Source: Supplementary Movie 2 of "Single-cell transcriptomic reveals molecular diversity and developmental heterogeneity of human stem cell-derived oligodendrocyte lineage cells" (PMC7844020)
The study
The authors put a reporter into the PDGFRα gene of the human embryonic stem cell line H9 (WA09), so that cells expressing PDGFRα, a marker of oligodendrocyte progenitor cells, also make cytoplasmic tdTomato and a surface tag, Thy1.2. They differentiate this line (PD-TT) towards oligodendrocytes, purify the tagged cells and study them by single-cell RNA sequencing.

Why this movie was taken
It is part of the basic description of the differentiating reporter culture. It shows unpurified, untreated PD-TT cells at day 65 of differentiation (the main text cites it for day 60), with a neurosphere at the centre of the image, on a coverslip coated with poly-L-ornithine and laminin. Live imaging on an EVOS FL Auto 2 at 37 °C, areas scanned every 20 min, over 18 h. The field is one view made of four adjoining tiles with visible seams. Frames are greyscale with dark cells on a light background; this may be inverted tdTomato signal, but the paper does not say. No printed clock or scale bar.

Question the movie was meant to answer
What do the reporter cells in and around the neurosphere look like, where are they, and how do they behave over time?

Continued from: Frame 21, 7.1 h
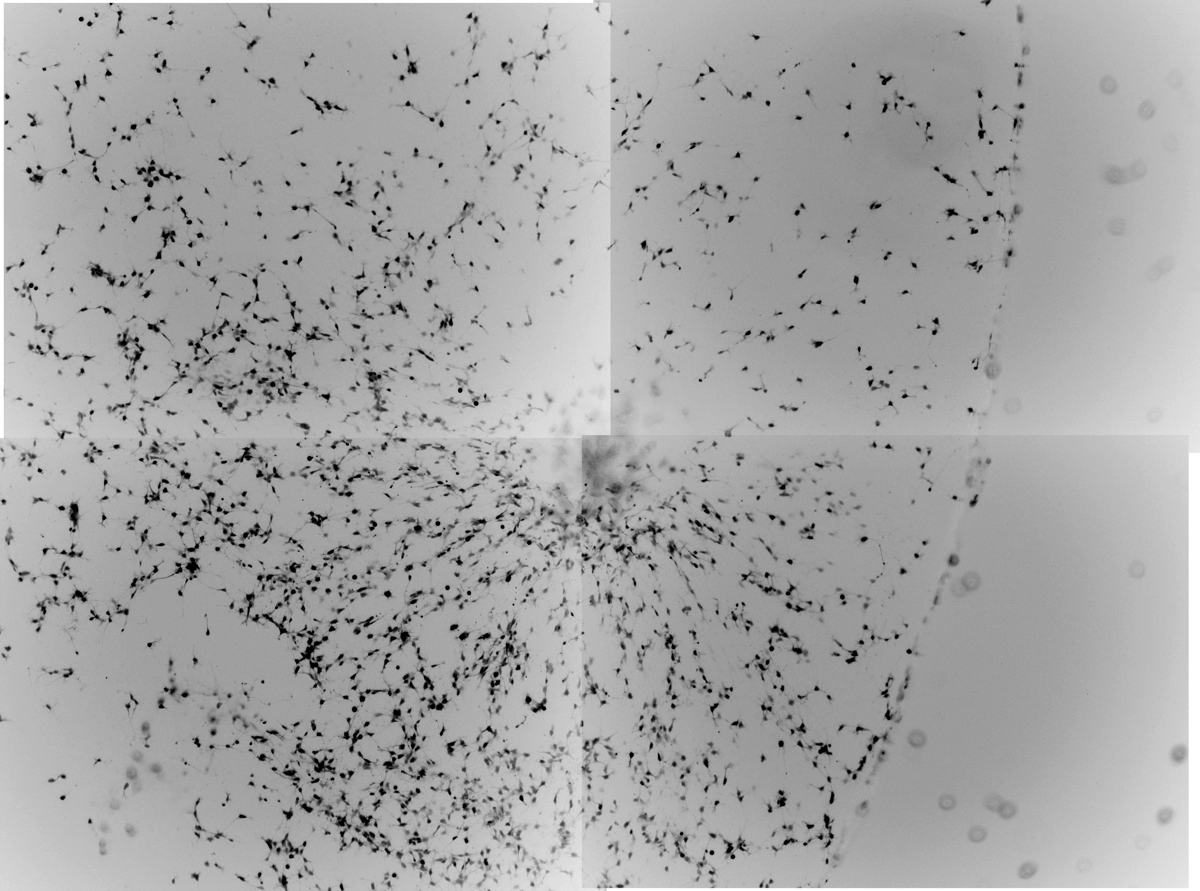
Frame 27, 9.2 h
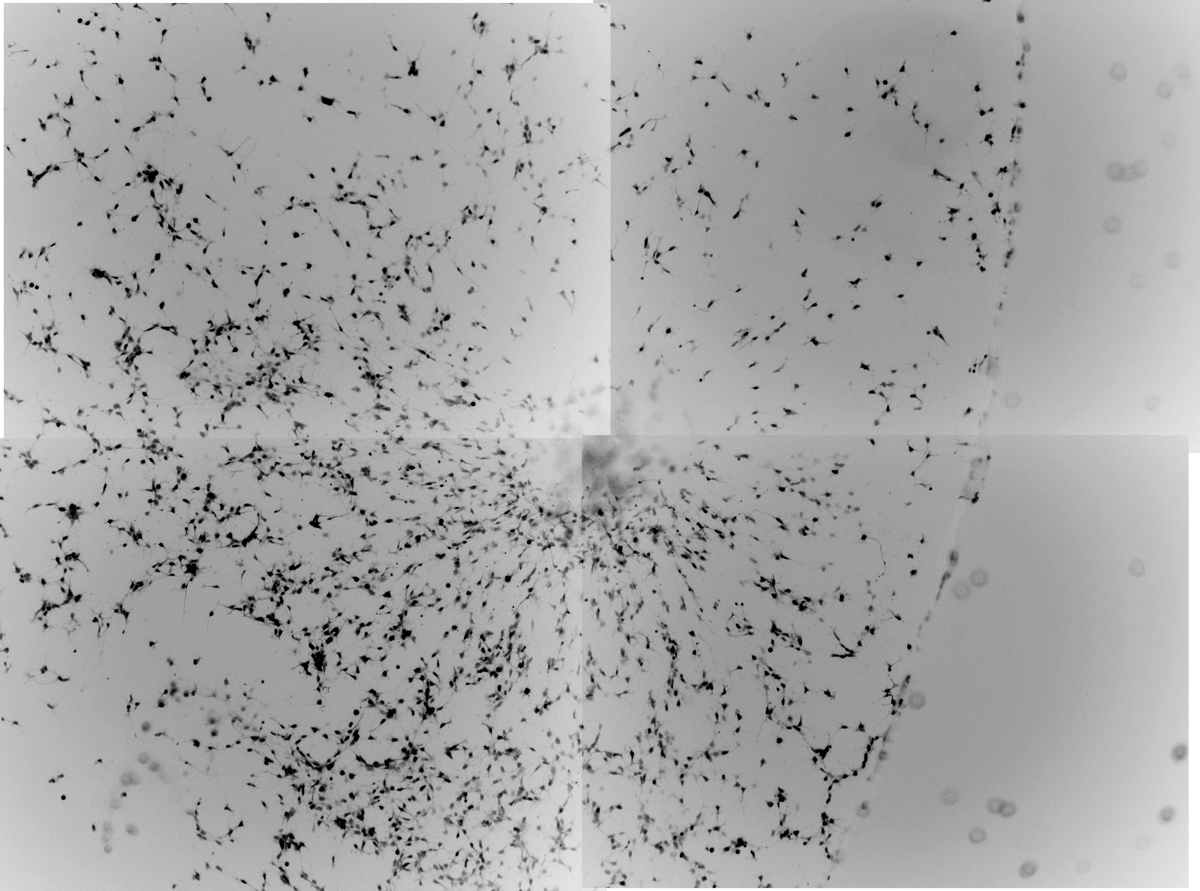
The reporter cells along the open patch are contracting into a knot again. The loose margin group gathers into a compact clump over the first hour and remains dense at 9.2 h, with clearer space around it and short strands to its neighbours. The loosening I reported at 7.1 h was therefore temporary, and cells probably aggregate in repeated bouts as processes adhere, pull and release. A thin process hangs into the patch from the neighbouring knot and is still out at 9.2 h, so some probes persist, while the patch stays largely empty.

Behind this margin, cells arrange themselves around a small clearing from about 8.1 h, and near the coverslip edge a strand becomes a curved chain joining two groups. Mutual tension could make both shapes, but hidden fibres or supporting cells could too. Closer to the sphere, the fan remains radial, though some files look more broken and their cells shorter.

Far from the sphere, the round cell that had been still for more than an hour splits in two at about 7.4 h, and its daughters move apart. The cells are slowing overall: their average step per frame is now about a fifth shorter than in the first 2.5 h. I see no clear net flow.

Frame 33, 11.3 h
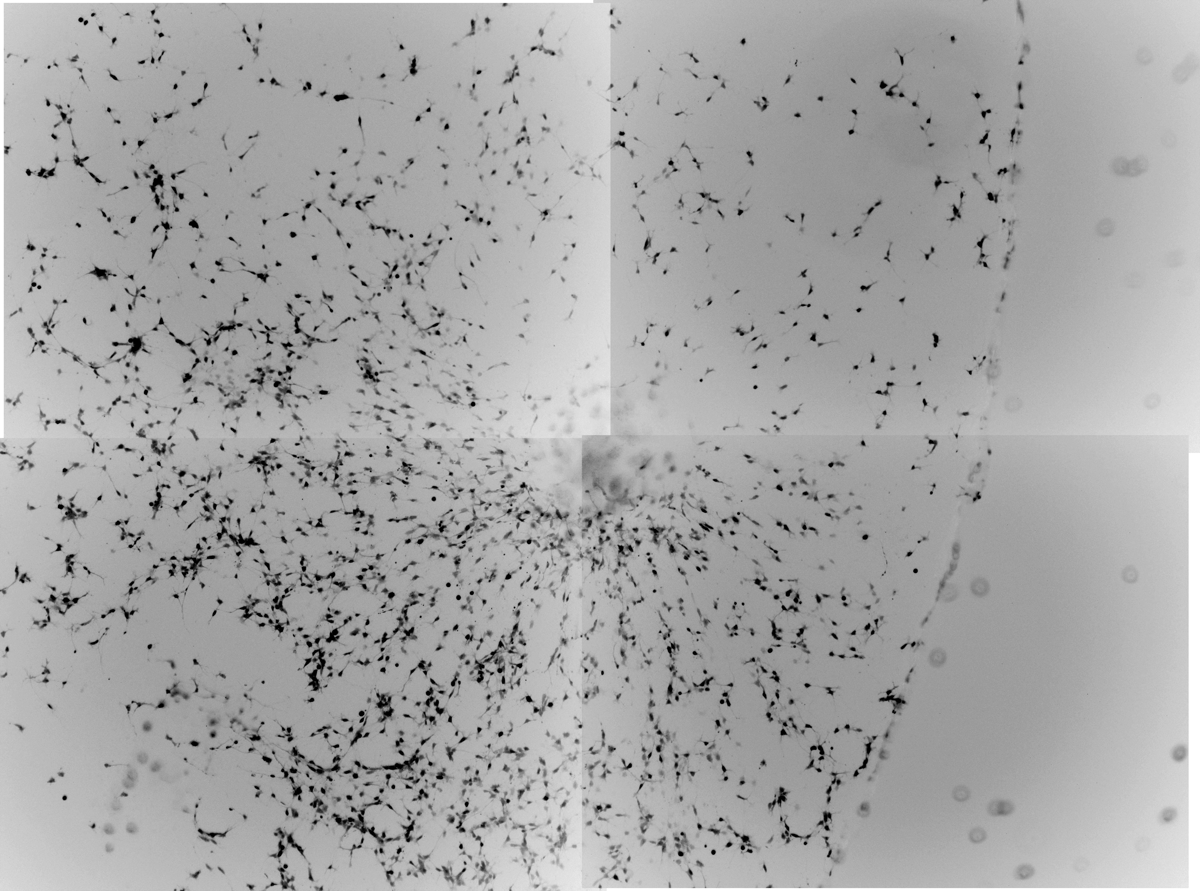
The reporter cells are still forming contractile groups that last about one to two hours and then slacken. The clearing behind the open patch has lost its ring of cells: by about 10.2 h many nearby cells pack into a short, dense bar, which is looser by 11.3 h. Over the same period the margin knot stretches along the boundary and opens out, so its compaction at 9.2 h was another temporary bout. Because one group tightens while its neighbour relaxes, local pulling through adhering processes is more likely than a culture-wide signal, though drag by unlabelled cells could do the same.

Not every contact is brief. Farther out, a loose group draws into a star-shaped cluster by about 10.2 h and stays that way, and cells across the patch form a more continuous arc. Thin processes again probe the patch without filling it.

Near the sphere, radial alignment persists without clear net flow. More separate bodies show on the sphere, but a focus change could explain this.

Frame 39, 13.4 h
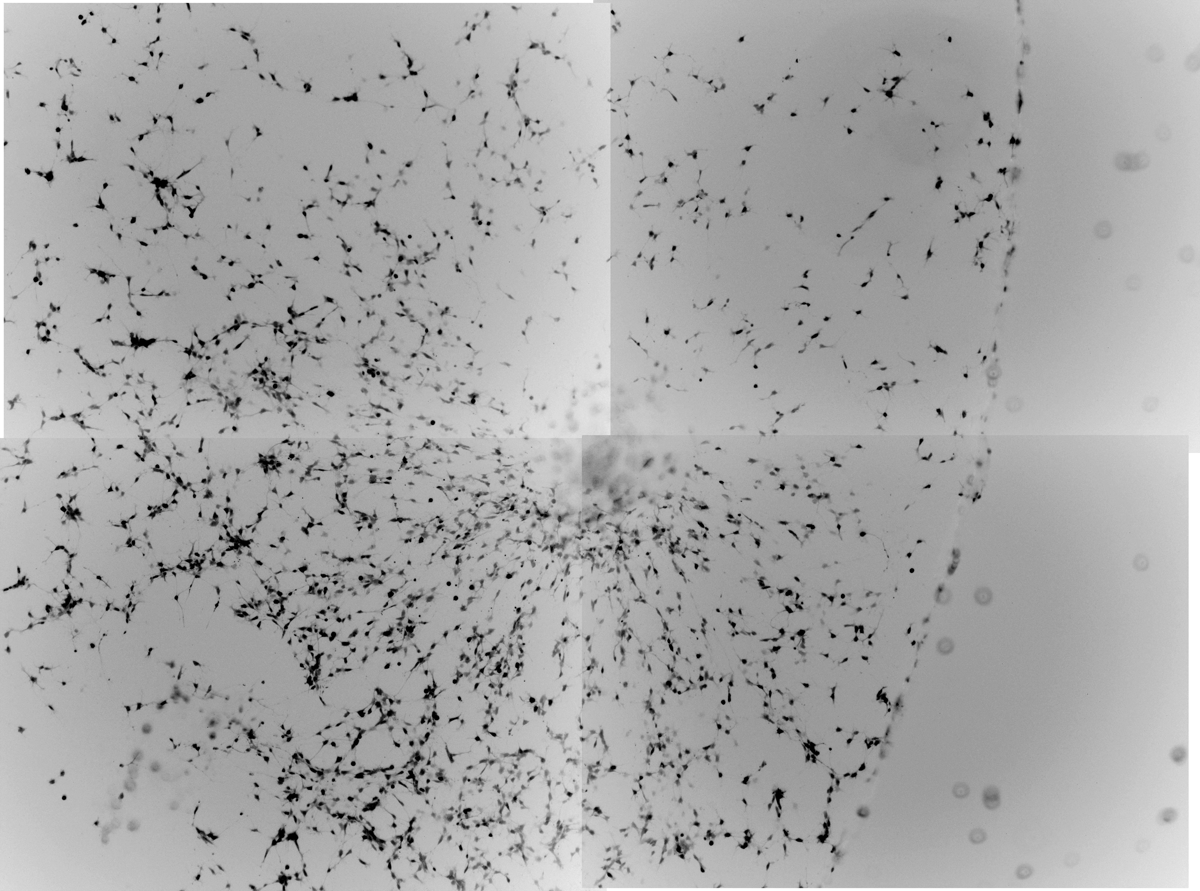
The reporter cells are still gathering into contractile nodes, and several far from the sphere now tighten together. Behind the open patch, a loose band draws into a star-shaped node by about 13 h, with strands of cells and processes running outward. Nearby, a rounder clump becomes distinct, and farther out a ragged cluster gradually flattens into a dense, compact bar. Cells probably collect where adhering processes pull from several sides, which would explain the strands joining the nodes. Tension in unlabelled cells or neurites beneath could do the same.

The main arc across the patch is still continuous at 13.4 h, so its contacts really are among the more durable ones. A shorter curved row just beyond it is less stable and opens into clumps after about 12.4 h. The dense tip beside the patch holds throughout, and the patch remains largely empty, so neighbouring groups differ in persistence.

Near the sphere, alignment remains radial without clear net flow. Isolated round cells neither move nor visibly divide, and no other division shows in this interval, so mitosis has become rarer than in the first hours.

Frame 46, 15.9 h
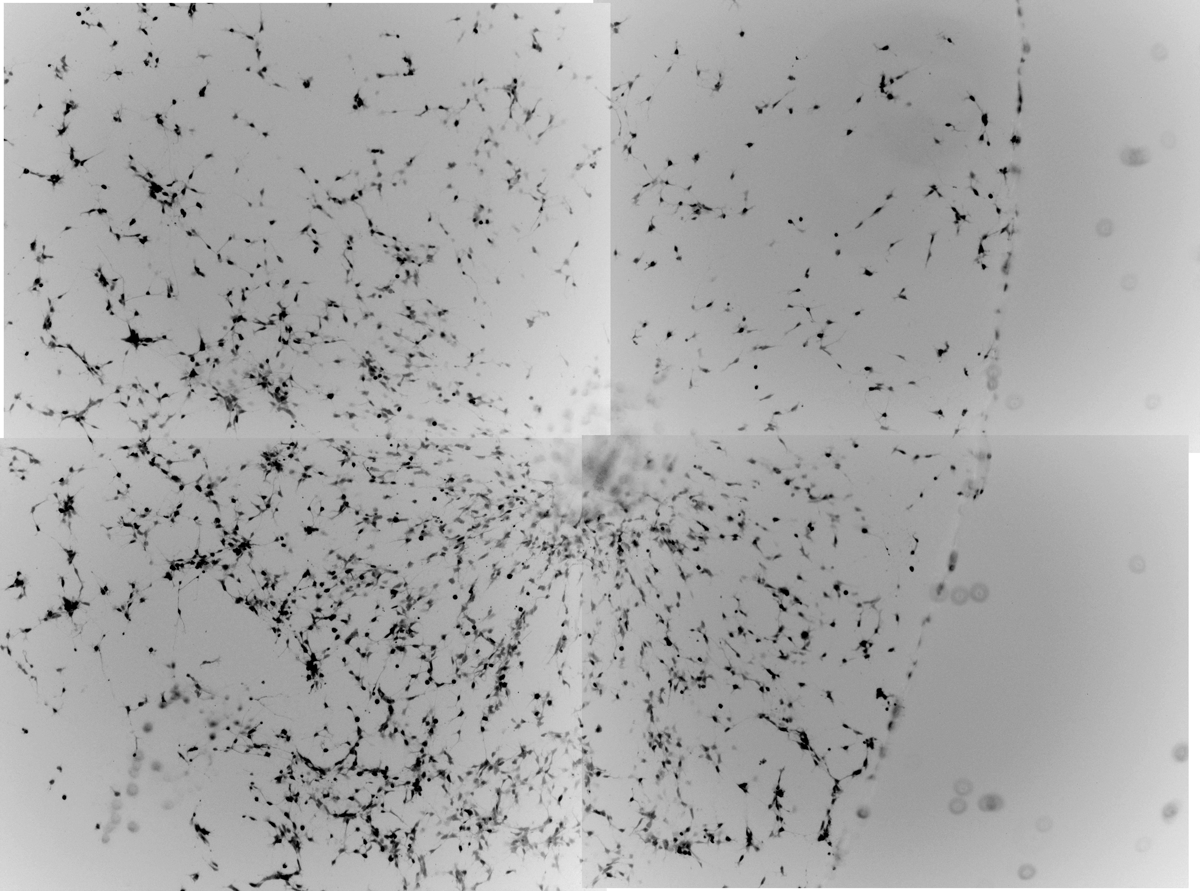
The reporter cells are now joining their contractile knots into a coarser network around the open patch. On the patch's far side, a loose row draws into a star-shaped knot by about 14.8 h and is still compact at 15.9 h, with a broken chain of cells and processes linking it to the group above. Behind the patch, the star-shaped node slackens while cells form a diagonal string leading into it, and margin cells line up more closely toward the dense tip. Near the coverslip edge, another node stretches into a strand that meets the edge group, and by about 14.8 h three strands there join at a clear Y-shaped junction. Chains between knots are expected if adhering processes carry tension and cells gather along those lines, though hidden neurites could provide the same tracks.

Persistence still varies: the dense bar farther out lasts the whole interval, becoming more star-shaped. Fine processes hang into the patch without filling it. Fan alignment near the sphere persists, although more of its outer cells look rounded, with no clear division or net flow.

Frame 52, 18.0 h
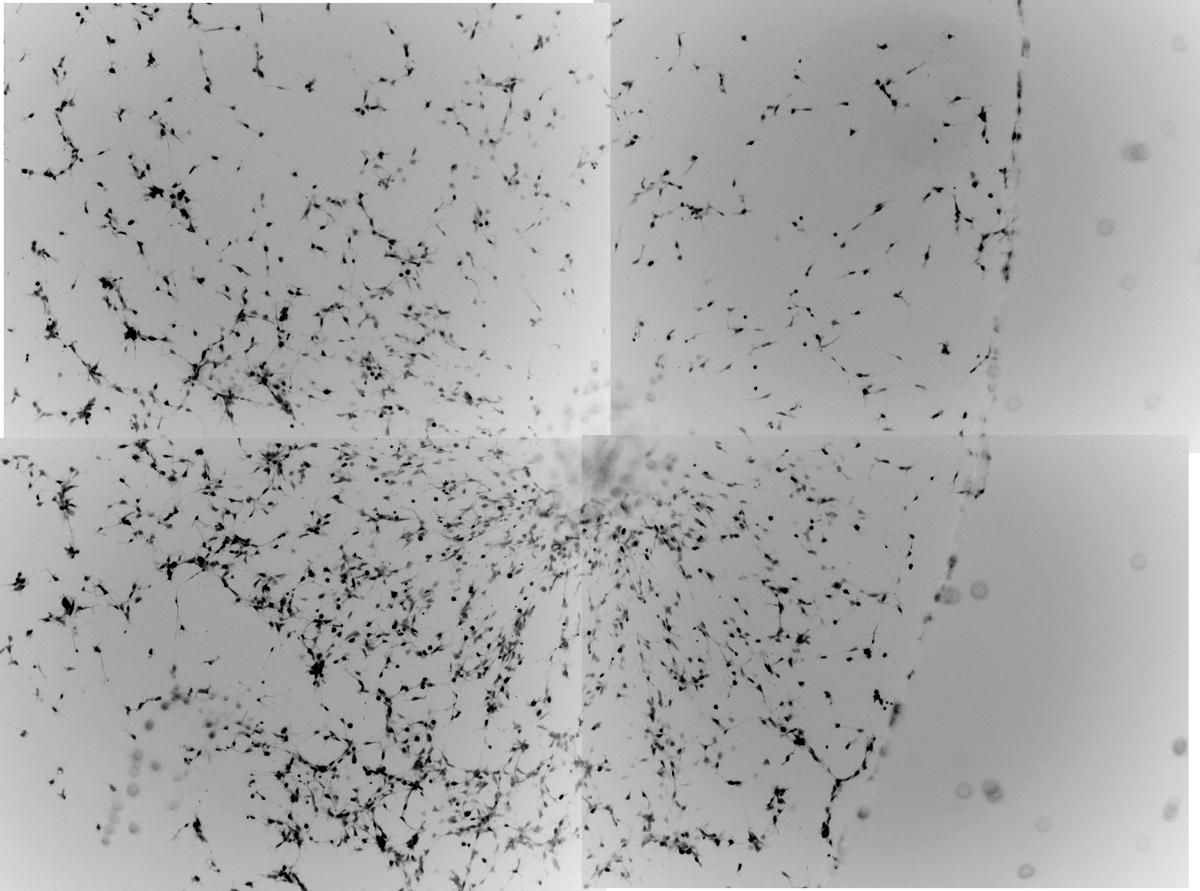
The reporter cells end the movie still reshaping their network, with tension probably drawing some nodes tighter as others slacken. The dense tip beside the open patch contracts into a small star-shaped knot by about 16.9 h and keeps that shape to 18.0 h, while the margin leading to it first straightens and then loosens slightly. Near the coverslip edge, the Y-shaped junction holds for the whole interval, as expected where adhering processes pull three ways, though hidden neurites could cross there too. The dense bar farther out, which I described as lasting, loses its length but keeps a compact, star-shaped core with a looser chain running from it.

A fine process with a small body near its end hangs into the patch for most of the interval, so not all probing is brief, yet the patch never fills.

Over 18 h, OPC-like cells divide, crawl and regroup around the sphere. Clear divisions are confined to the first 7.4 h, and by the last hours the average step per frame is about a third shorter than at the start. I see no net outward flow or departure from the sphere; its more distinct bodies could reflect focus.

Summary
Neural cells derived from human stem cells, probably seen through PDGFRα-driven tdTomato, divide and crawl across laminin around a plated neurosphere, forming and breaking contacts as they go. At 0 h most cells near the sphere are slender, with one or two long processes lined up radially; farther out they point in many directions. Motility is visible by 0.4 h, with shifts of up to about a body length per interval.

At least 13 round, process-free cells split between 0.4 and 7.4 h, and daughters that can be followed regrow processes and part; I found no clear division later. Fine processes cover about a third less area by 5.3 h, and movement per frame falls by about a third by the end.

From about 4 h, cells collect into files, knots and star-shaped nodes. Many slacken within one to two hours, while some hold longer. By 14.8–18 h, chains link nodes around an open patch that never fills. Adhering processes under tension probably drive this, though hidden neurites or glia could guide or drag the cells.

Comparing first and last frames, I overstated the stability of the fan: alignment survives close to the sphere, but is largely lost in the outer fan. I saw no clear net flow.

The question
The movie answers partly. Well over a thousand presumed reporter cells surround the sphere, densely on one side and sparsely on the other, stopping at the probable coverslip edge (all frames). They are mostly small, bipolar or few-branched, consistent with OPCs (best at 0 and 1.4 h). They divide (1.1, 1.8 and 2.5 h), crawl, extend and retract processes (0–5.3 h), and regroup, increasingly in clusters and chains (11.3 and 18.0 h).

Cells in the sphere are poorly resolved; separate bodies are clearer at 11.3 and 18.0 h, perhaps because of focus. The movie cannot confirm identity or show reporter-negative cells, and divisions in crowded areas are probably missed.

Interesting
1. Cells lose fine processes, slow down, and stop dividing visibly after 7.4 h. This could mean maturation, stress from light or culture conditions, or used-up growth factor. I am sure of the early divisions and fairly sure of the slowing, not of the cause; stationary specks stay sharp while most processes are lost, so focus is unlikely there. Compare unimaged sister cultures and lower light doses, replenish PDGF, and measure EdU, viability, OLIG2, O4 and MBP.

2. Cells form nodes joined by chains, some tightening while neighbours loosen. In living tissue OPCs usually repel each other on contact [PMC8766310], so clumping is notable. Adhesion and tension could organise it, or hidden neurites could. I am confident of the pattern, moderately of the tension. Cut strands by laser, inhibit myosin II with blebbistatin, and stain neurites and astrocytes.

3. An open patch stays largely empty for 18 h although fine processes reach into it. It may lack laminin or supporting cells, or repel OPCs. I am confident it stays open, unsure why. Stain laminin and all nuclei, then recoat or pattern the surface.

